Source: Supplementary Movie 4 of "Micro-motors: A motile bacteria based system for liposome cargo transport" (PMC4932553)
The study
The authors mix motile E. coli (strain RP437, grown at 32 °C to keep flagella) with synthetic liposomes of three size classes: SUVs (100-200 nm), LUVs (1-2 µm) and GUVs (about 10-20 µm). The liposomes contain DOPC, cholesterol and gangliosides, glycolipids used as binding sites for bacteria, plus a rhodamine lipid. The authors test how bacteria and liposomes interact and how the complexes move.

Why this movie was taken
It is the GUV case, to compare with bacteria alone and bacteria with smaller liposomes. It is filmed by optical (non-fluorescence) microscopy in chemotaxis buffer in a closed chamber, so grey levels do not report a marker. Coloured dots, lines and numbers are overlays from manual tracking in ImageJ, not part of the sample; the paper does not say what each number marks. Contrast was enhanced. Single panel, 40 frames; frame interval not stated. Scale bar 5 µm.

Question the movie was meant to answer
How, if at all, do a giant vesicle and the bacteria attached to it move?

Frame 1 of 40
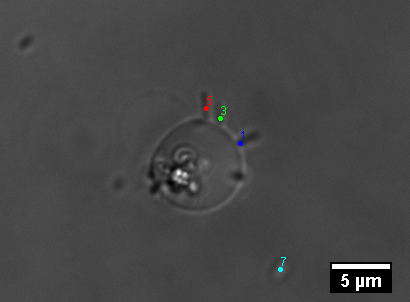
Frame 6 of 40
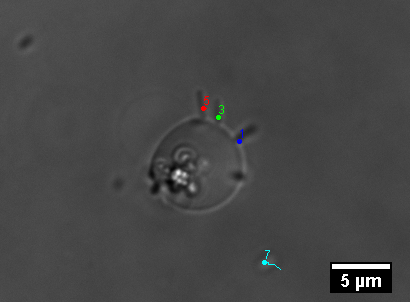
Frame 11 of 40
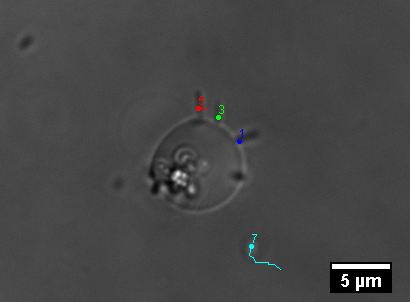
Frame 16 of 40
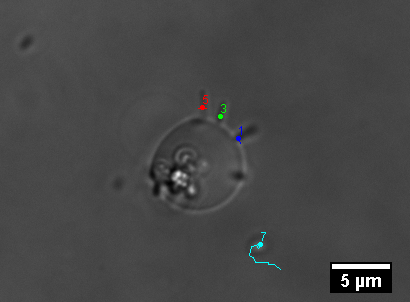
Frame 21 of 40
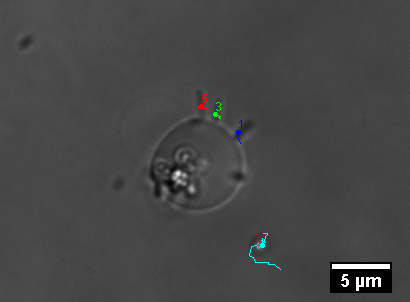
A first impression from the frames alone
An end-held bacterium changes place on a stationary vesicle, so its attachment probably slips in the fluid bilayer. Seen: the rod's base creeps up to about 0.9 µm along the rim toward the vesicle's top and ends about 0.6 µm from its start, while the outline and right flank body stay in place. Whole-vesicle rotation would carry the flank body too. Established: lipids and lipid-bound ligands diffuse in a fluid bilayer. Inference: the cell's binding patch slides, so thrust at such a site could be spent on membrane flow rather than towing. The final slide reverses, so thermal diffusion is as good a driver as flagella.

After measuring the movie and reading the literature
An attached bacterium shifts along a stationary vesicle
On one giant lipid vesicle that stayed put, two of four attached rods shifted about half a micrometre along its rim while two others and a reference body showed no clear net shift; random motion is enough to explain the one studied, and the paper's 'vesicle speed' appears to come from hand marks on such rods.

A bacterium held by one end can be fixed to its vesicle or free to wander over it. In a fluid bilayer the second is expected, because the binding lipids move. The decisive tests, vesicles with a frozen membrane and cells with paralysed flagella, are not in this paper, so what follows concerns movement and not its cause.

With the hand-placed dots masked out, the right upper rod's attachment point shifts toward the top of the vesicle by about 0.45 µm in averaged frames; counted from frame 1 it peaks at 0.87 µm and ends 0.52 µm away, close to the first reader's figures. Tip, middle and base shift alike, so the net change is not a tilt about a fixed foot. The same tracker sees at most 0.25° on a synthetic still sequence and recovers an imposed shift for this rod. The vesicle's centre moves 0.07 µm.

The rod also moves relative to its neighbours: 0.44-0.58 µm from rods 3 and 5 and the flank body. But only two of four rods make a sustained shift. The other mover, at lower left, goes the same way round and hardly separates from rod 1 (0.13 µm), and it sits beside debris that itself shifted. Some shared rotation may therefore be mixed in, and tilting out of the plane cannot be excluded without depth. The claim that rods move independently holds for rod 1 against its neighbours, not for all rods.

For rod 1 nothing suggests driving: flipping the signs of its own steps gives as large a net shift about half the time. The lower-left rod is marginally directed (p about 0.05, uncorrected). The idea that swimming thrust is spent on membrane flow is untested; nothing shows that these cells are pushing.

The source paper plots the same tracks in Figure 4D and reads them as Brownian motion of the vesicle; it does not describe a cell moving on the vesicle. The path per frame of the three rod markers matches its three tabulated GUV speeds with one factor, 47.1-47.5, and the bacteria-only movie gives 48.7-48.9; the LUV movie does not share that factor. I infer that the published 2 µm/s measures hand marks on attached rods while the vesicle hardly moved.

Receptor-bound micrometre dumbbells are already known to diffuse on giant vesicles (PMC10214445). What remains is a bacterial example on one vesicle, ordinary in kind, and a caution about what the published speed measured.

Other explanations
Shared rotation of the vesicle or membrane in the image plane, with the flank body held back or not on the membrane, about 15%. For: rod 1 and the lower-left rod, on opposite sides, turn the same way; thermal rotation of about 3.7° rms is expected at 48 frames/s; the dark cap at the top and the left rim also shift that way. Against: it must carry rods 3 and 5 too, and rod 1 moved 0.44-0.51 µm relative to both.
Out-of-plane rotation, about 12%: could shift bodies at different heights unequally. Against: rim junctions stay visible. Cannot be excluded without depth.
Flagellar driving or active membrane flow, about 8%: the lower-left rod is marginal (p = 0.04-0.05, uncorrected over five bodies). It also lies beside a debris cluster that itself moved about 0.28 µm, and its identity as a bacterium is not certain. Rod 1 shows no directedness.
Pivoting, defocus or tracking error for rod 1, about 5%: against it, equal tip/middle/base shifts and the synthetic still and ramp controls.

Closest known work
PMC10214445 (opened passages) is nearest: micrometre dumbbell colloids bound through mobile receptors 'diffused on the GUV surface' before wrapping. Same: an elongated micrometre body on a GUV moves over it. Differs: inert colloids. Left as new: a bacterium as the body, seen on one vesicle.
PMC9407364 (opened passages): E. coli inside GUVs propel them through membrane tubes; no sliding of outside cells in the passages read.
PMC13333194 (opened passages): alga inside a liposome, membrane flow measured; cites the source paper.
PMC11940534 (opened passages): Pseudomonas rearranges glycolipid bilayer domains; no sliding in the passages read.
PMC9813155 and PMC9101053 (not opened, search openings only): particle uptake by GUVs.

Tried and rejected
My earlier claim that all rods move independently was too wide: rods 3 and 5 do not exceed their own jitter, and the two movers go together. My earlier statement that the 0.9 µm peak was too high was wrong: it depends on taking frame 1 as the start. The first injected-rotation test covered only the flank with a separate matcher; the full tracker was then tested.
First circle fit had about 4 px residual, replaced by one of 0.54 px. Inner lower-left feature jumped to the search limit and was dropped; 2-D registration of the lower-left rod jumped late. Rod orientation from the axis fit is too noisy (17-55°). Level correlation of rod 1 with the lower-left rod (0.89) is weak evidence, since two drifting traces often correlate; their step correlation is 0.27. Base steps of rod 1 also correlate with flank steps (0.45), so some frame-to-frame jitter is shared. Movies 2 and 6 were not opened: no GUV by caption.

